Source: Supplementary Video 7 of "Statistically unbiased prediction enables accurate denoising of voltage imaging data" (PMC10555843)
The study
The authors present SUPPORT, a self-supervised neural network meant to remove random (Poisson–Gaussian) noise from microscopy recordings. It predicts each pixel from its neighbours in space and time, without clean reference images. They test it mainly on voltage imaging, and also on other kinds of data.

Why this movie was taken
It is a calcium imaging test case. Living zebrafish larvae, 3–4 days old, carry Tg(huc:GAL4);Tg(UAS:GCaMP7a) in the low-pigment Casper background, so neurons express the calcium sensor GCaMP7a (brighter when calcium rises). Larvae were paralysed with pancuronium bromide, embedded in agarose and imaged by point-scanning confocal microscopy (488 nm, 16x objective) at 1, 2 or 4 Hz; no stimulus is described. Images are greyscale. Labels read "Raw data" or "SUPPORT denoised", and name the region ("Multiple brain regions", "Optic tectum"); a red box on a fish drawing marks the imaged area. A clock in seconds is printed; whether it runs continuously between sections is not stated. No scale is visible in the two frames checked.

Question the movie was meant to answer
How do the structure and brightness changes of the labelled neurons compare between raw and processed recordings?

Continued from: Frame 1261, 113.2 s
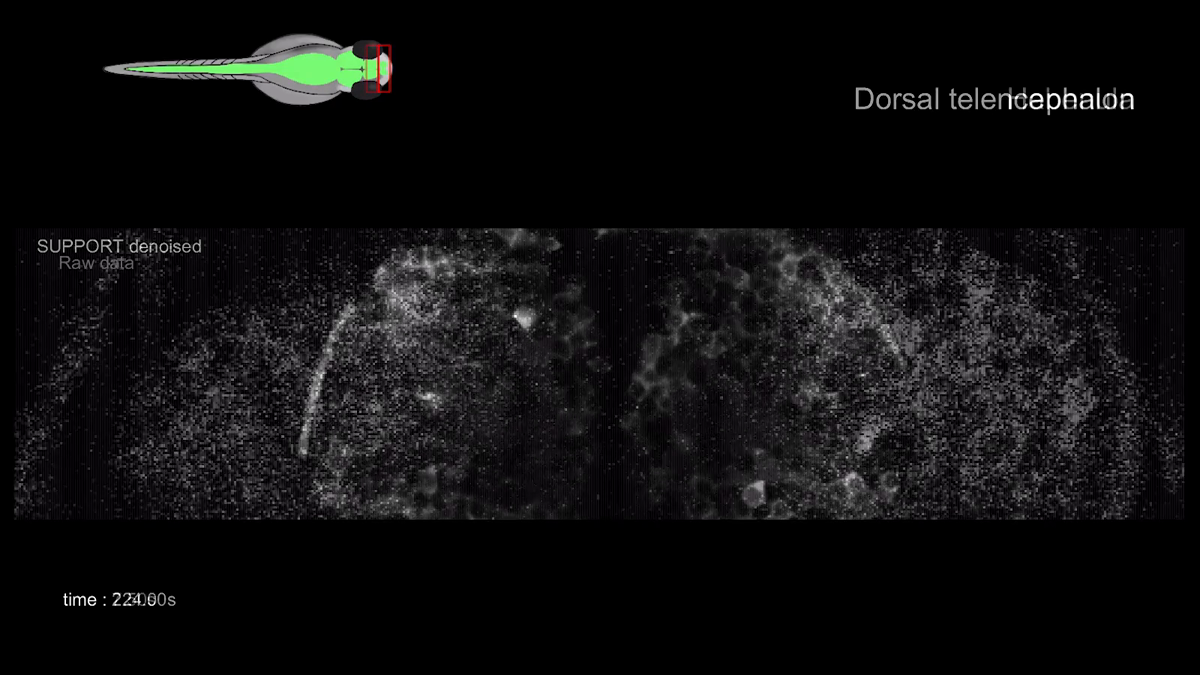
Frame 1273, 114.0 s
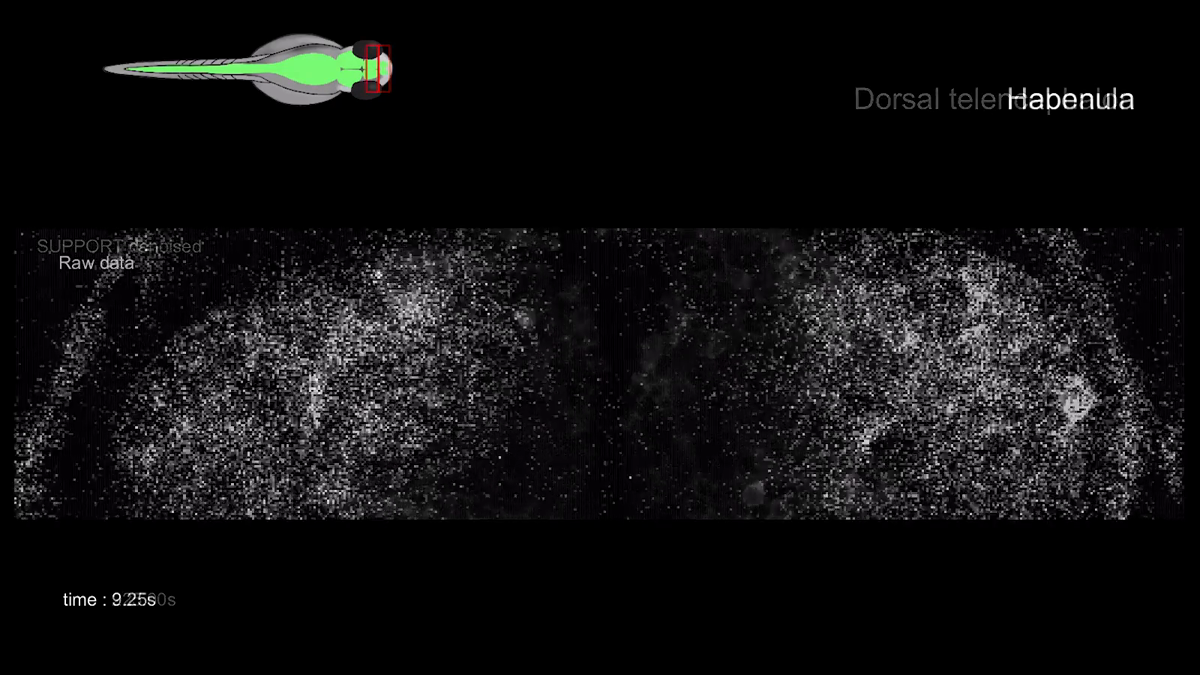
The habenulae come into view as two lobes of sensor-bearing neurons flanking a dark midline, and one may already contain local calcium changes. The general brightening as the telencephalic cells disappear is the cross-fade, so it says nothing about firing. Two sites in one lobe do not simply follow it. A compact lateral patch, perhaps one large neuron or a few cells, comes to stand out more from its surroundings by clock time 9.25 s. A medial clump beside a dark void instead loses contrast while the lobe gains signal. This could reflect one site starting to fire as another clears calcium, but photon noise leaves both changes tentative.

Brighter patches elsewhere may be neuropil, where incoming axons meet habenular dendrites, or dense cell groups. In other zebrafish work, habenular neurons fire spontaneously, receive forebrain and sensory input and project to the interpeduncular nucleus. Left and right differ in wiring, but this raw view cannot show whether their activity differs.

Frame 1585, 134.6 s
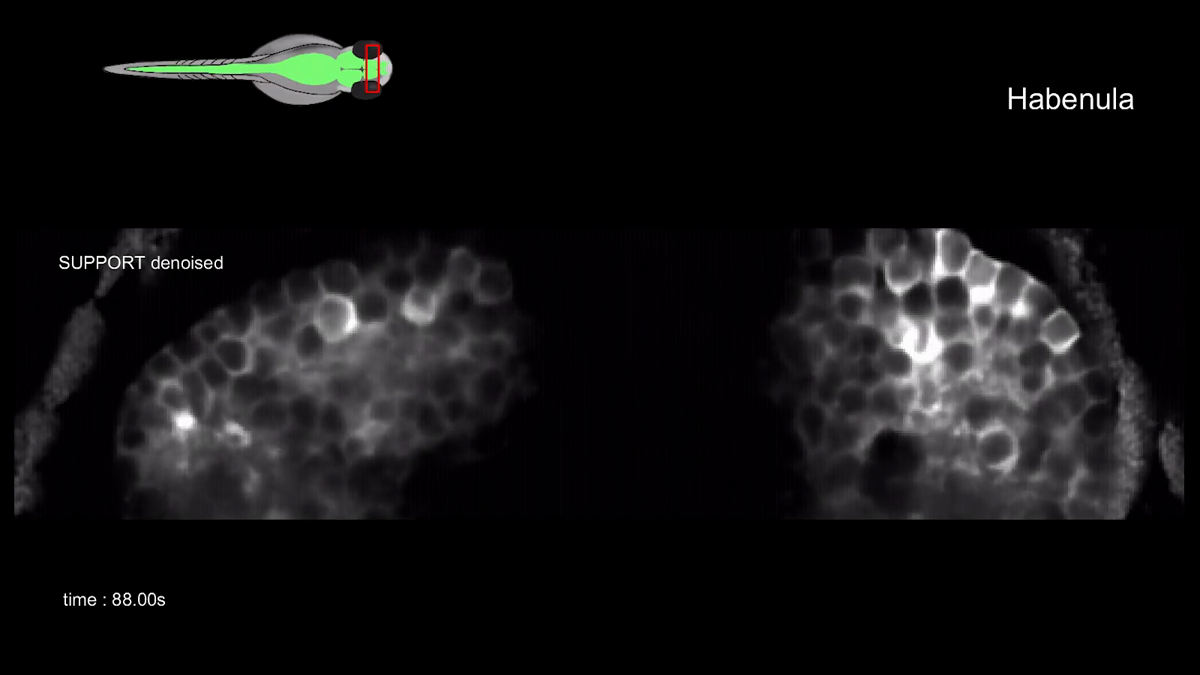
Habenular neurons fire in changing local subsets, and by clock time 88 s one lobe has recruited many of its anterior cells. A medial cell crescent bright at 23 s fades by 35.5 s, and a neighbouring one lights by 49.25 s. An edge clump brightens in raw data from about 74 s, the medial group joins from about 84 s, and by 88 s several edge neurons and nearby neuropil are all strong. This staggered recruitment fits shared input or local excitation. One outer clump stays bright throughout, suggesting sustained firing or strong expression.

Both tentative sites from the last note now look like activity: the lateral patch is a neuron that peaks near 25 s and fades by 35.5 s, and the clump beside the void is bright again at 49, 57 and 79 s, the last two in raw data.

In the opposite lobe, a posterior-lateral cluster peaks near 35 s and at 48–58 s, and another cell there bursts at 79–84 s, so its cell bodies mostly follow their own timing. Fine neurites in the posterior neuropil of both lobes, however, flash together at 27, 48–49 and 88–89 s, each for 2–4 s. Common afferents could do this; in other zebrafish work several nuclei project to both habenulae [PMC4844923].

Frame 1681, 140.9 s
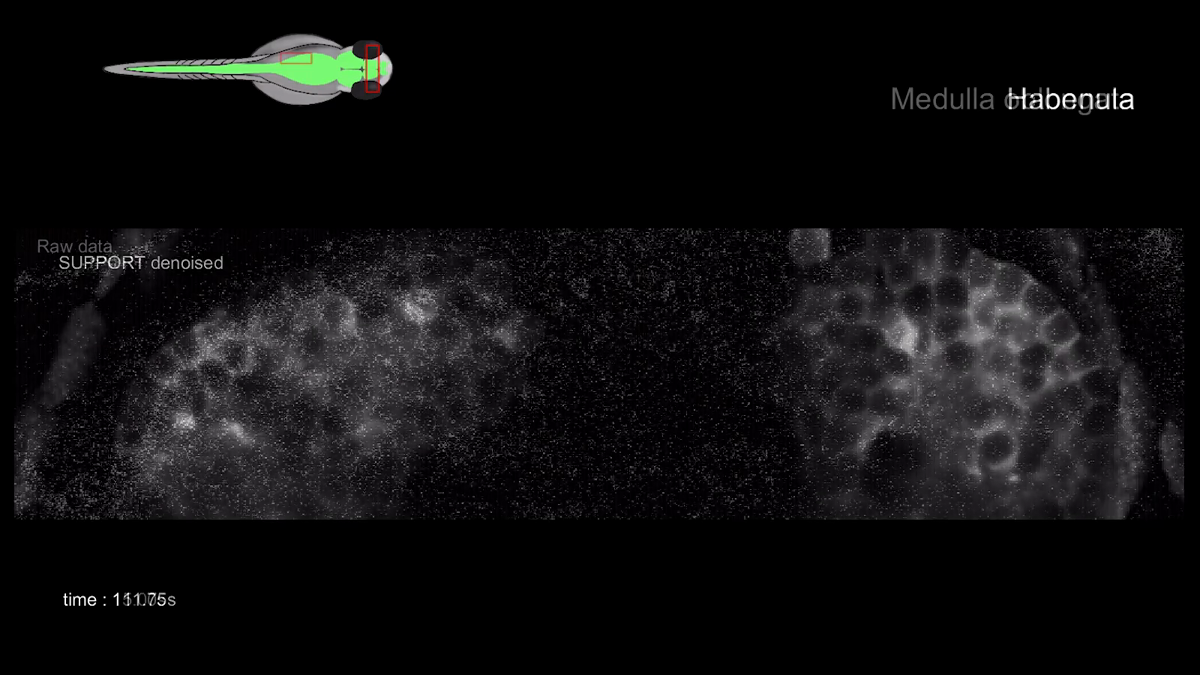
The habenular lobe's shared burst breaks up as its neurons return to baseline at different rates. Most anterior edge cells and the nearby neuropil weaken between clock times 88 and 99.25 s. In the medial pair, one neuron fades by 95.5 s while its neighbour stays bright through 108 s. One edge clump is still strong at 99.25 s, then declines by 108 s. Shared drive has probably ended while a few cells keep firing, although slower calcium clearance in them could look similar. A fine process below the medial cell stands out at 104.25 s. A ring-shaped neuron beyond the dark void, medial to the cell that fired near 25 s, brightens at 107–108 s with small spots beside it, probably active neurites.

In the opposite lobe, posterior-lateral neurites dim by 91.75 s, flash again at 95.5 s and are nearly quiet by 99.25 s. The posterior neuropil of the first lobe flashes at the same moment, repeating the joint flash at 88–89 s, so an input common to both lobes probably fired twice about 7 s apart. The cell bodies do not copy it: the first lobe's medial neuron keeps its signal between flashes, and a lateral edge cell in the opposite lobe brightens alone at 108 s.

The final dimming and grain are a cross-fade to raw medulla oblongata, not silencing.

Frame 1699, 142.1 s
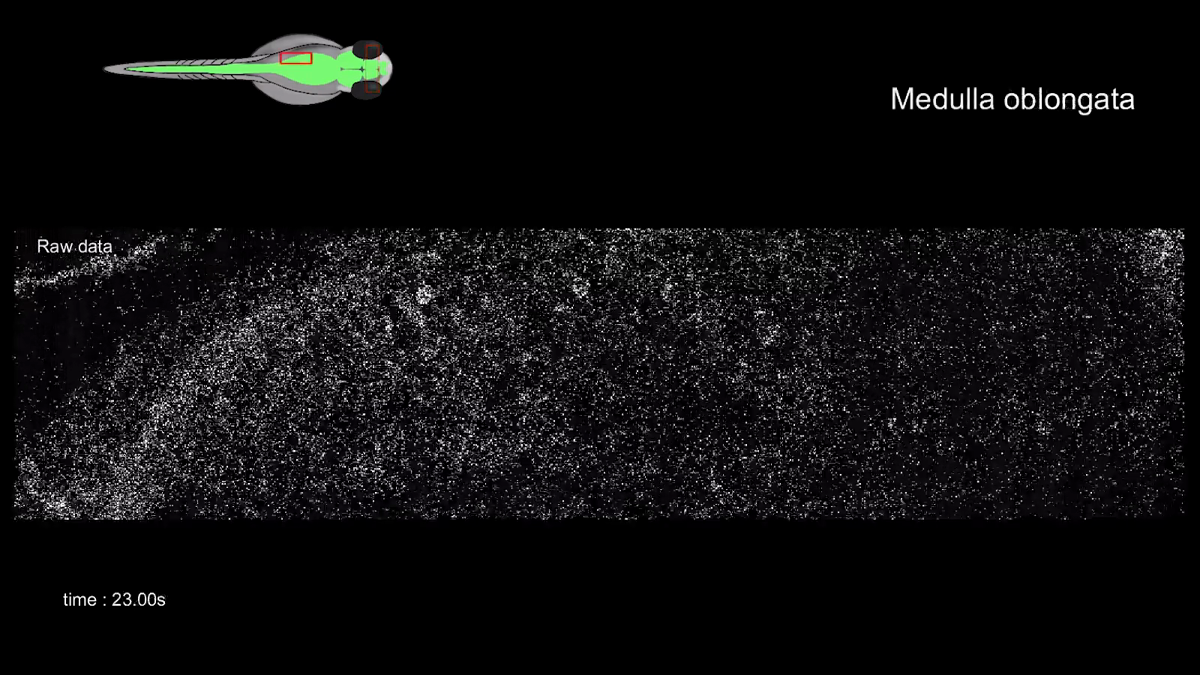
The medulla oblongata replaces the habenulae, showing sensor-bearing neurons on one side of the caudal hindbrain, but no calcium burst can be identified yet. The habenular rings vanish together in the cross-fade, so their disappearance is not silencing.

If head and tail lie as in the fish drawing, the dense curved band follows the lateral side of the medulla and bends inward toward the spinal cord. Weaker tissue signal continues on both its inner and outer sides, so it is probably a neuropil or fibre band just inside the margin rather than the margin itself. A thin strand beyond the dark gap could be skin or a peripheral nerve. Signal is weaker in the rostral half, perhaps from sparser labelling or focal depth, apart from one corner patch.

A few compact spots near the band look like single neurons, one faintly ring-shaped. At least two persist from clock time 18 to 23 s, which fits either strong expression or sustained firing. In other zebrafish work, this region holds reticulospinal and premotor neurons that drive swimming, along with cranial motor neurons, but the pan-neuronal label cannot separate these types here.

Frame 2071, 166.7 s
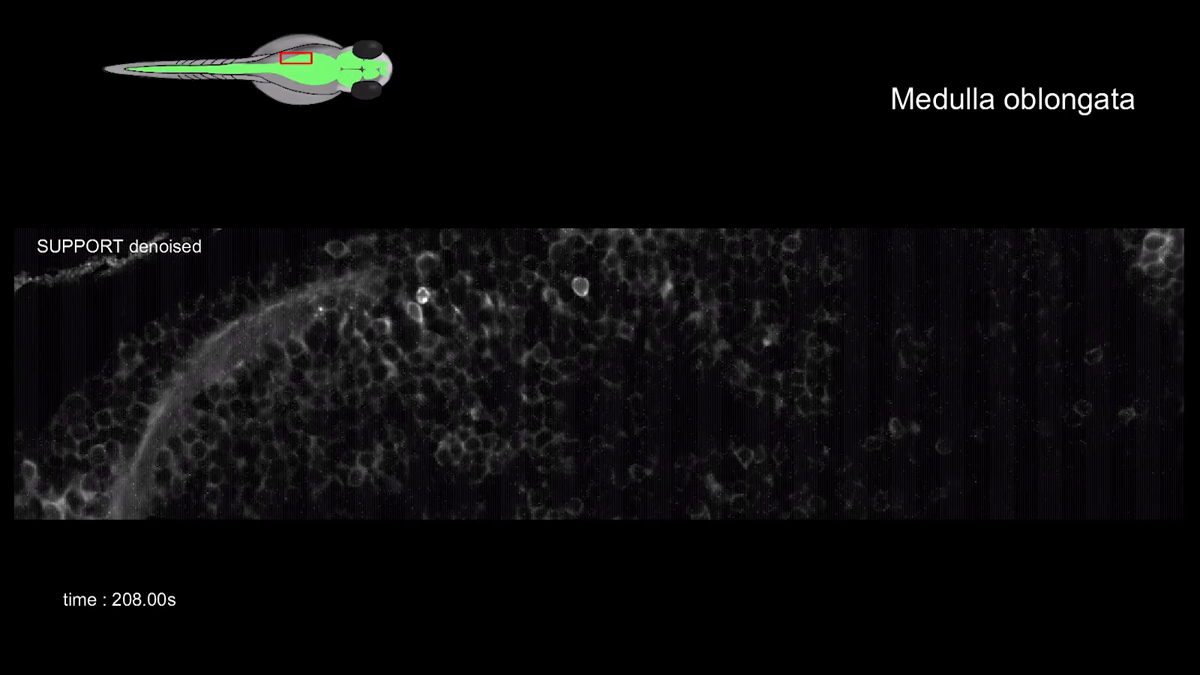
A small caudal group of medulla neurons fires repeatedly while most neighbours hold their baseline. Beside the inner bend of the curved band, one cell is intensely bright at clock time 53 s and a neighbour stays bright to about 63 s; both have faded by 83 s, when a cell at the group's edge remains bright. The whole group then bursts together, rising at about 115 s, strongest near 123 s and gone by 145 s. A weaker rise at 180 s is low again by 208 s. Shared premotor input or mutual excitation probably recruits changing subsets; the spacing is irregular, and nothing here links it to fictive swimming.

The band is smooth, streaked neuropil, probably a longitudinal axon tract, with cell bodies on both sides. It is mostly steady, but a short segment on its outer edge flashes at about 88–90 s, when the group is fairly quiet, so it is probably one neurite or varicosity with its own activity.

The two persistent spots are single neurons that remain bright, favouring expression or high resting calcium. Farther rostrally along the cell layer, another neuron flares strongly only at 180–183 s, and a cell near the corner cluster stands out at 178 s, suggesting independent activity. Sparse rings toward the head suggest few labelled cells in this plane.

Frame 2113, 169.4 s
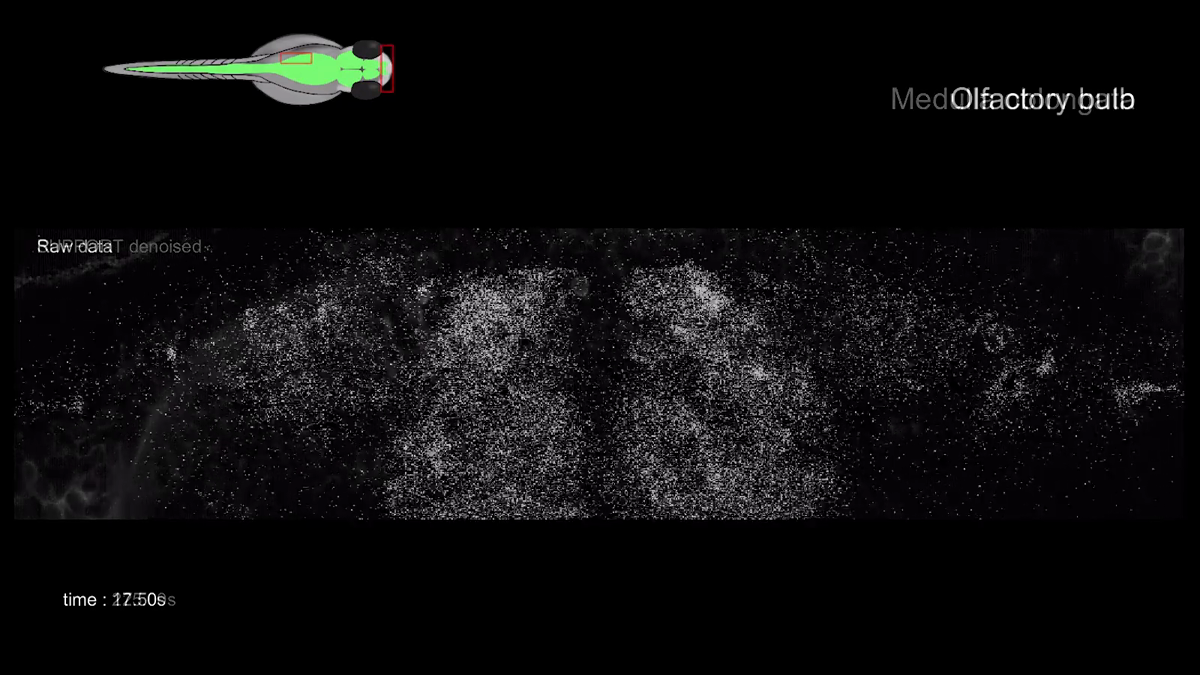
A short segment of the medullary fibre band repeats its calcium rise: a small elongated spot on its outer edge starts at clock time 210.5 s, is bright at 213–215.5 s and largely gone by 218 s, at the same place as the flash near 90 s. Another stretch farther caudal in the band lights at 213 s. They are probably varicosities or neurites, perhaps of one axon, filling with calcium during a burst and clearing it within seconds. A neuron beyond the persistent ring-shaped cell also flashes at 210.5 s and is back at baseline by 213 s, while that ring-shaped cell remains bright.

The raw view then fades in on the olfactory bulb, two sensor-bearing lobes flanking a dark midline. An anterior patch in one lobe gains contrast by 17.5 s, perhaps activity in glomerular neuropil or a cell group, but the cross-fade and photon noise leave this tentative. Weaker lateral signal and small clumps farther out could be olfactory epithelium, whose sensory neurons project to the bulb, although their identity is not resolved here.

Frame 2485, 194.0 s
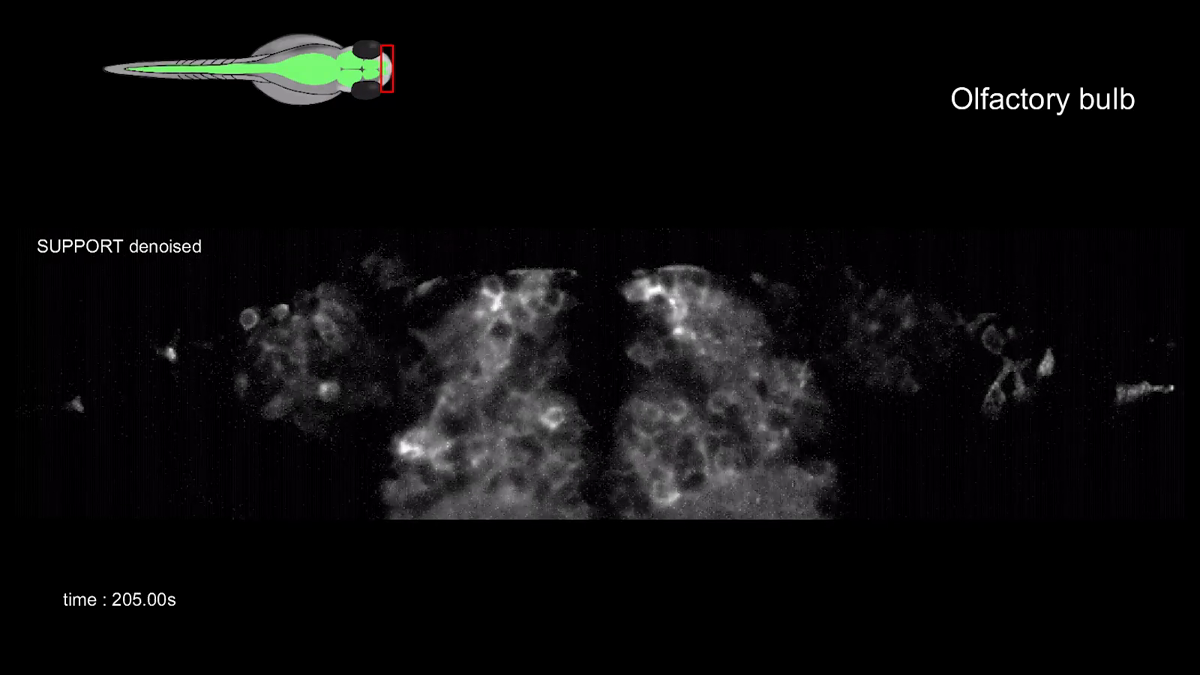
Olfactory bulb cells and neuropil show calcium rises at changing local sites, and the two sides show no shared timing. The largest event is a burst across the anterior and lateral part of one bulb, rising by clock time 117.5 s and fading after 125 s; some of the same cells had been raised more weakly at 60–72 s. In that bulb the anterior core flares again near 140 s, is joined by a medial neighbour at 167–175 s, and both weaken by 190 s. Farther back, probably in rostral pallium, a neuron and its process are bright at 77–90 s and mostly faded by 112.5 s; a ring-shaped neuron rises slowly and stays raised from about 140 s, and a lateral group flickers repeatedly, strongest near 205 s.

In the other lobe, an anterior-lateral site is bright at 75–85 s. A curved anterior band shows in raw data at 112.5 s, is low at 172.5 s and returns from 180 to 205 s. With no odour described, spontaneous glomerular or mitral-cell activity is likely. The earlier anterior patch was probably activity too, since it is weak by 50 s.

The rounded lateral cell clusters fit olfactory epithelium. The outermost branched shapes stay steady and look more like skin or pigment cells.

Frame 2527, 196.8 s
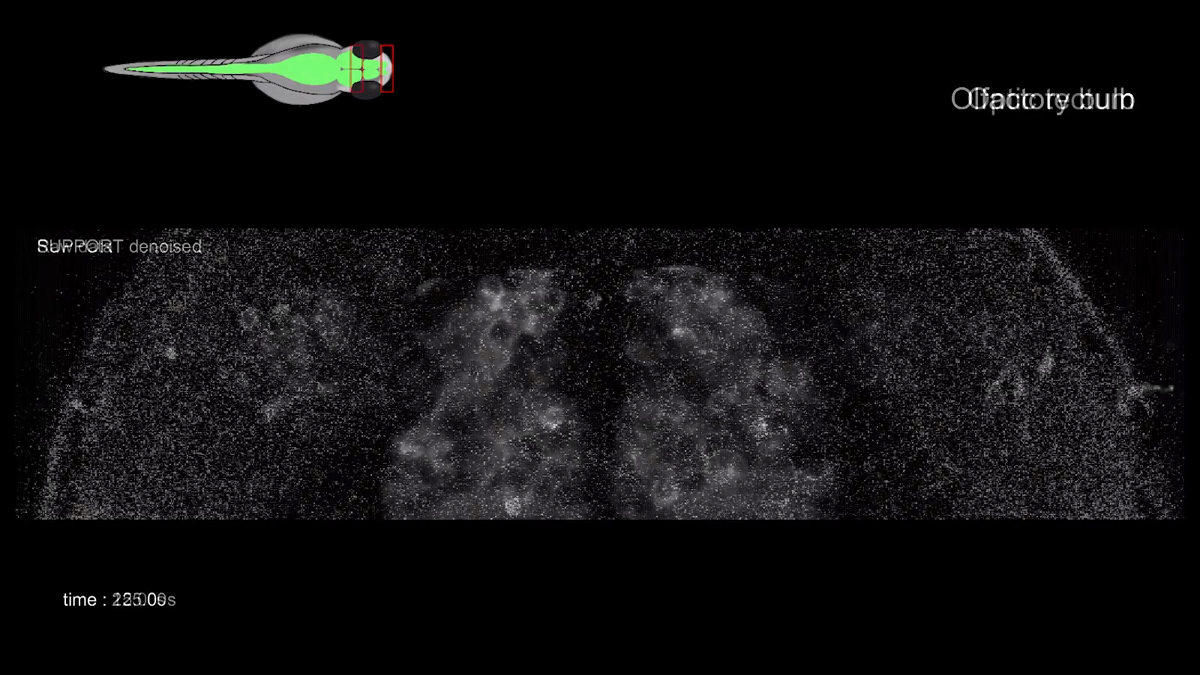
The two olfactory bulbs change independently: one bulb's anterior burst ends while the other's activity rises only slightly. The curved anterior band, bright at clock time 205 s, weakens by 207.5 s and is nearly gone by 212.5 s, except for one spot at its posterior end. Across the midline, the anterior core is marginally stronger at 212.5 s, when a smaller medial spot rises more clearly, and both decline by 217.5 s. Separate local drive, with calcium cleared over several seconds, would explain this. Because the bulbs showed no consistent timing earlier in the recording, this single near-coincidence is not evidence that one bulb inhibits the other.

Farther back, probably in pallium, the lateral group peaks at 207.5 s and then fades, while a ring-shaped neuron in the opposite lobe brightens between 205 and 212.5 s and stays raised to 217.5 s. The medial ring-shaped neuron remains bright, consistent with sustained firing or slow clearance.

The final dimming is a cross-fade to raw optic tectum. Its broad lateral areas and thin curved margins, probably skin or the tectal surface, appear, and the two compact clumps cannot yet be called active.

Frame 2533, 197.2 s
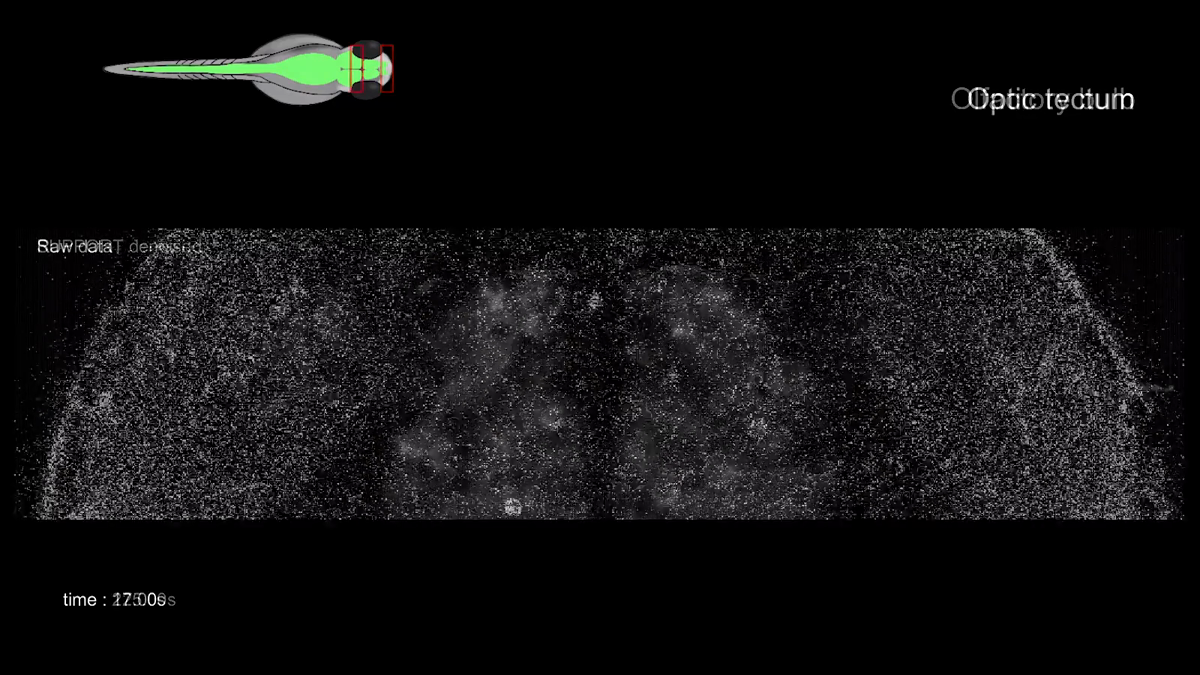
The optic tectum now supplies most of the signal, and its neurons carry sensor across both halves, but no calcium burst can be identified yet. The olfactory bulb cells fade together as the views blend, so they have not fallen silent.

Tectal signal is densest in the broad lateral areas and sparser toward the midline. In other zebrafish larvae, retinal axons meet tectal dendrites in lateral neuropil while most cell bodies lie more medially and deeper, so this pattern may reflect neuropil, although focal depth or dense labelling could look the same. The thin curved margins remain compatible with skin or the tectal surface.

Three compact spots stay in place up to clock time 17 s: a rounded one beside the midline at the posterior edge, a smaller one near the midline farther forward, and one in the medial part of the opposite half. They are probably single neurons or tight clusters. Their persistence fits strong expression, high resting calcium or sustained firing, and only a later dimming would favour activity.

